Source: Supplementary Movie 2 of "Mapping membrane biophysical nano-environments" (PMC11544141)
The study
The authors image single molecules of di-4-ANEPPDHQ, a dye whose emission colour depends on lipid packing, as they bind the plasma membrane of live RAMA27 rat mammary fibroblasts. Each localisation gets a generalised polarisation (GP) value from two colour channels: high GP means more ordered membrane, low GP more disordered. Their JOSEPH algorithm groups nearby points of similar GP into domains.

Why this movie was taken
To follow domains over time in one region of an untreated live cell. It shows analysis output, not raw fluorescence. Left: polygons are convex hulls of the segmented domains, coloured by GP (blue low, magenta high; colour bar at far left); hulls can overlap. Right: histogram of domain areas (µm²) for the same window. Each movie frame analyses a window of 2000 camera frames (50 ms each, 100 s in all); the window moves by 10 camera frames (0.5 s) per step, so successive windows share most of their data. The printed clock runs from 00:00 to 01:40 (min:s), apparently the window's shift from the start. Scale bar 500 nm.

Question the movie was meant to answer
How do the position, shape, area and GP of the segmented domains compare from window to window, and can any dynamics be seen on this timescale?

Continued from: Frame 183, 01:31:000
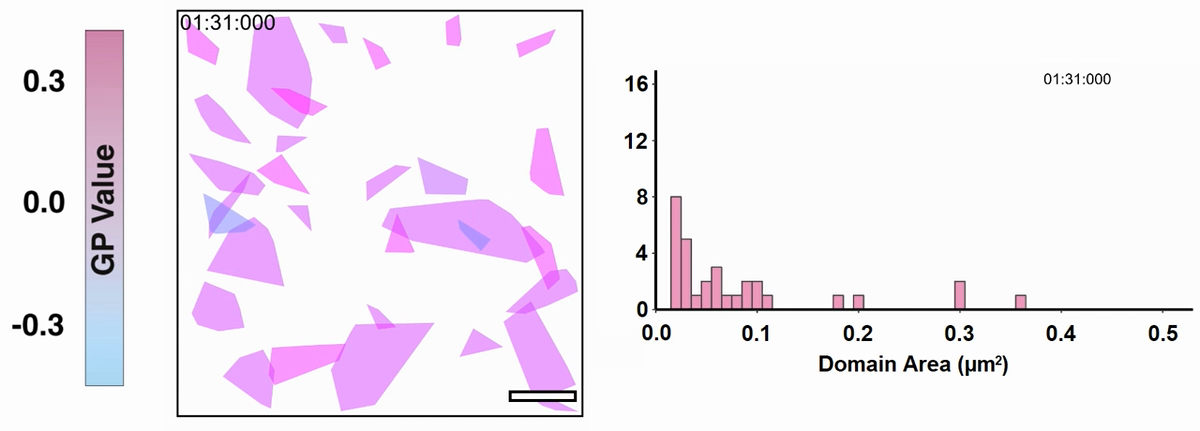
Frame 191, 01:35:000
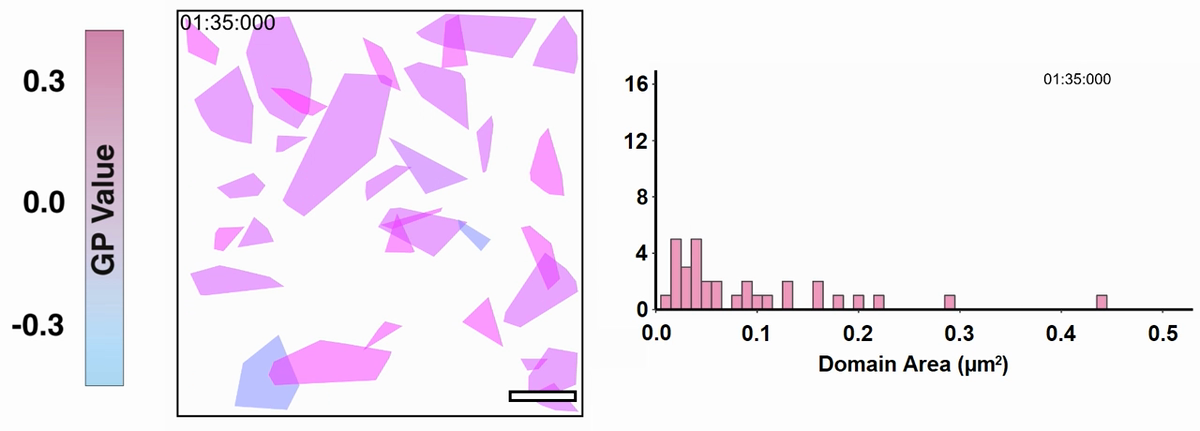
The membrane's small, strongly contrasted sites hold while the broad environments around them are regrouped. At the centre, a disordered sliver and a nearby ordered patch stay in place as the 0.36 µm² intermediate domain around them changes shape at 93 s, is lost at 93.5 s and returns smaller by 94.5 s. The right-edge ordered spot likewise outlasts a 0.44 µm² host mapped at 92–92.5 s but gone by 93 s. Such sites probably keep a real packing contrast, whereas broad domains rest on weak links between points.

In the upper left, the intermediate hull breaks into ordered pieces at 93 s and is restored by 94.5 s. The corner's ordered patch persists, but its low-GP cluster has stayed unmapped for 4.5 s, so later windows must show whether this is more than a lapse in grouping.

The lower-left low-GP patch reappears at 91.5 s, drops out at 93.5 s and is back by 94 s, supporting a recurrent looser bias there. Another intermediate domain, about 0.44 µm², appears at 95 s. Only 4% of the data was replaced, so these reversals still favour regrouping.

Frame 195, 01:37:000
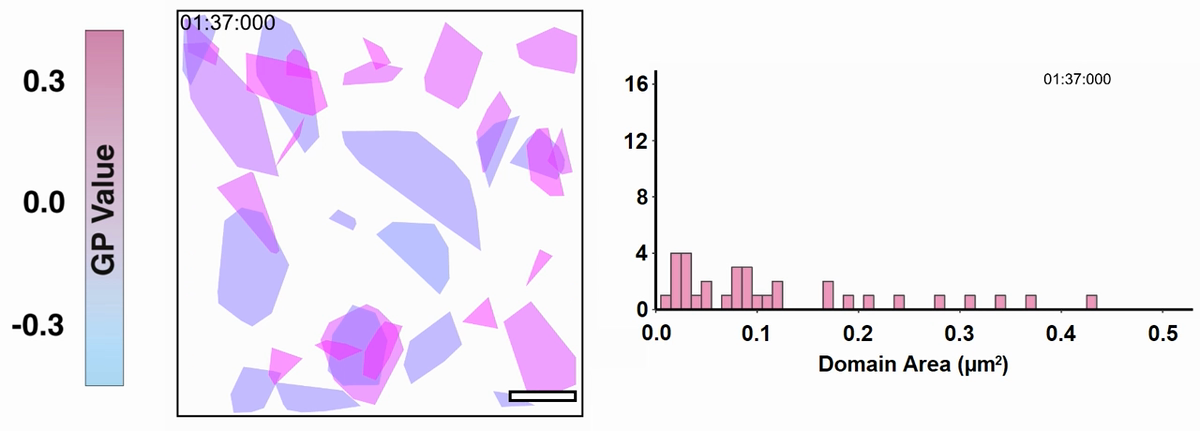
The membrane's loose-packing component is mapped again across much of the region, probably because mixed GP populations are once more being separated. First the map thins: the upper-left domains, including the long-lived ordered one and the corner's ordered patch, are gone by 95.5 s, and the 0.44 µm² domain beside them by 96 s. Then, in the single step to 97 s, low-GP hulls appear at the centre, left side and lower edge, several crossing ordered ones. Domain count rises from 27 to about 33, and domains of 0.15 µm² or more double from five to ten. Only 0.5% of the data changed in that step, so regrouping fits better than sudden loosening.

The upper-left ordered domain is back in place after three unmapped windows, and the low-GP corner cluster returns beside an ordered patch after 6.5 s, so both absences look like lapses in grouping. Low-GP signal at the centre and left side also recurs as at 84.5 s, consistent with persistent looser subpopulations there.

The central disordered sliver and its ordered neighbour hold to 96.5 s but are lost by 97 s, so small sites are not always steadier than broad ones. The right-edge ordered spot persists, now overlapped by low-GP membrane.

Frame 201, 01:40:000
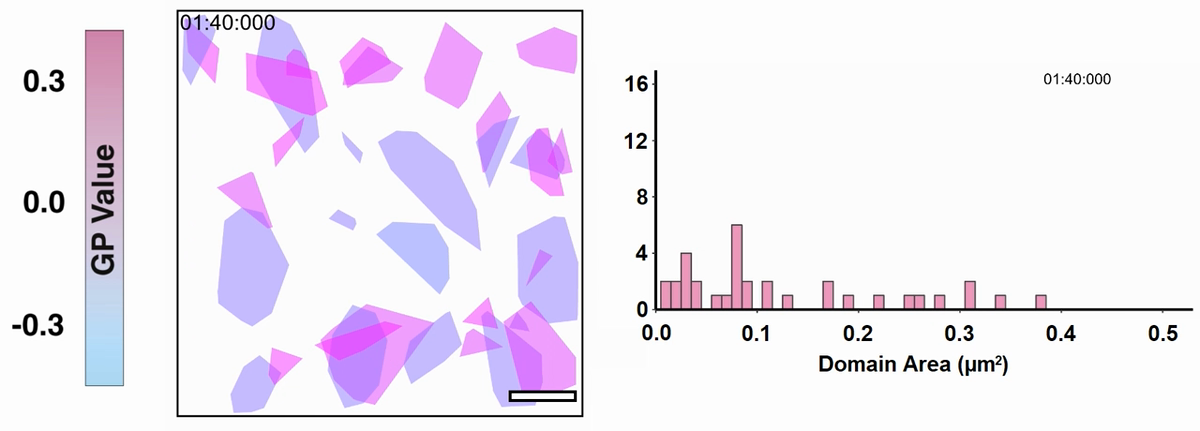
The membrane ends the movie with loose and tight packing still mapped side by side, and the loose component extends to the right side. Low-GP domains appear there by 99.5 s, one of about 0.31 µm² around a small ordered patch that was already present, and another across the lower-right ordered domain. Local order persists within or beside looser surroundings, so mixed environments seem likelier than general loosening, especially as only 3% of the data was replaced.

The central low-GP domain contracts from about 0.43 to 0.31 µm² at 98.5 s, leaving a separate sliver. A lower-edge one joins at about 0.44 µm² by 97.5 s and divides again at 100 s, while the intermediate upper-left domain is lost at 97.5 s. These steps still resemble regrouping.

If the clock is the window's shift, this window shares no data with the first. Order in the upper left and at the lower right, and disorder at the lower left, therefore recur in independent localisations. The two maps share about 32% of their combined mapped area, against about 19% when one is displaced over the other, and GP in the shared area correlates (about 0.4, against about zero). This suggests lasting local biases, though not fixed domains.

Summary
The fibroblast's plasma membrane is a fluid bilayer whose lipid packing varies locally. Tighter packing usually gives di-4-ANEPPDHQ a higher GP, although cholesterol and membrane electric fields also shift this dye [PMC5802044, PMC13112443]. Because each map pools 100 s of dye binding, its domains are averaged environments rather than fixed groups of lipids. The membrane stayed a mosaic throughout, usually with 25–40 mapped domains, most covering 0.1 µm² or less. One strongly ordered site in the upper left was mapped in 195 of 201 windows, missing only at 70.5–71.5 and 95.5–96.5 s. Order at the lower right, and disorder in the upper-left corner and lower left, also kept recurring with interruptions. Around them, broad intermediate domains repeatedly formed, split and vanished, as at 47–47.5 s when all five largest were lost. The map thinned to about 20 domains at 60 s and then refilled. Low-GP hulls spread across ordered ones at 80.5 s, were lost at 84 s, reappeared at 84.5–85.5 s and returned at 97–100 s. Such jumps replaced as little as 0.5% of the data, so they probably reflect regrouping of mixed or weakly contrasted membrane.

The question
Partly. Position is the steadiest property. The first and last windows share no data, yet their domains share 32% of the combined mapped area (about 19% when one map is displaced), and GP in the shared area correlates at about 0.4 (about zero when displaced). Chance placement of many hulls does not readily explain that. Shape and area are the least stable, with domains up to about 0.49 µm² appearing or vanishing within one step. GP stays high or low at some sites, but the left side and centre switch between intermediate and low. Mapped areas overlap by 83% between successive windows on average, 47% after 5 s and 31% after 20 s, although those windows still share 95% and 80% of their data. Much of the visible change therefore exceeds the turnover of data and probably comes from segmentation, so the movie does not cleanly separate membrane dynamics from it. No directed domain movement was convincing.

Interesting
1. Ordered and disordered membrane recur side by side in the upper left (00:00, 00:38.5, 01:12.5, 01:28, 01:40), despite corner loss at 90.5–96.5 s. Adhesions, caveolae or cortical actin, which confines phospholipids in other fibroblasts [PMC4484492], might hold such a site. Moderate to high confidence in recurrence, low in cause. Test: image paxillin, caveolin-1 or actin alongside, then perturb actin, comparing recurrence with GP values shuffled among localisations.

2. An ordered spot at the right edge repeatedly lies within a less ordered domain (for example 1–2, 30.5–32.5, 51–55, 66.5–72.5 and 87–88 s) or within or beside low-GP membrane (40–44, 60.5 and 97–100 s). This could be a tightly packed core with a looser surround. Moderate confidence in recurrence, low in structure. Test: measure radial GP from raw localisations in non-overlapping windows.

3. The mapped membrane reads as progressively more ordered over about the first minute and stays so in many windows to 96.5 s, before low GP spreads at 97–100 s. Packing might drift, but bleaching, focus or channel balance could do this, and the late reversal is a single 0.5 s regrouping step. Low confidence. Test: track whole-region GP distributions over longer recordings, with fixed cells and supported bilayers as controls.

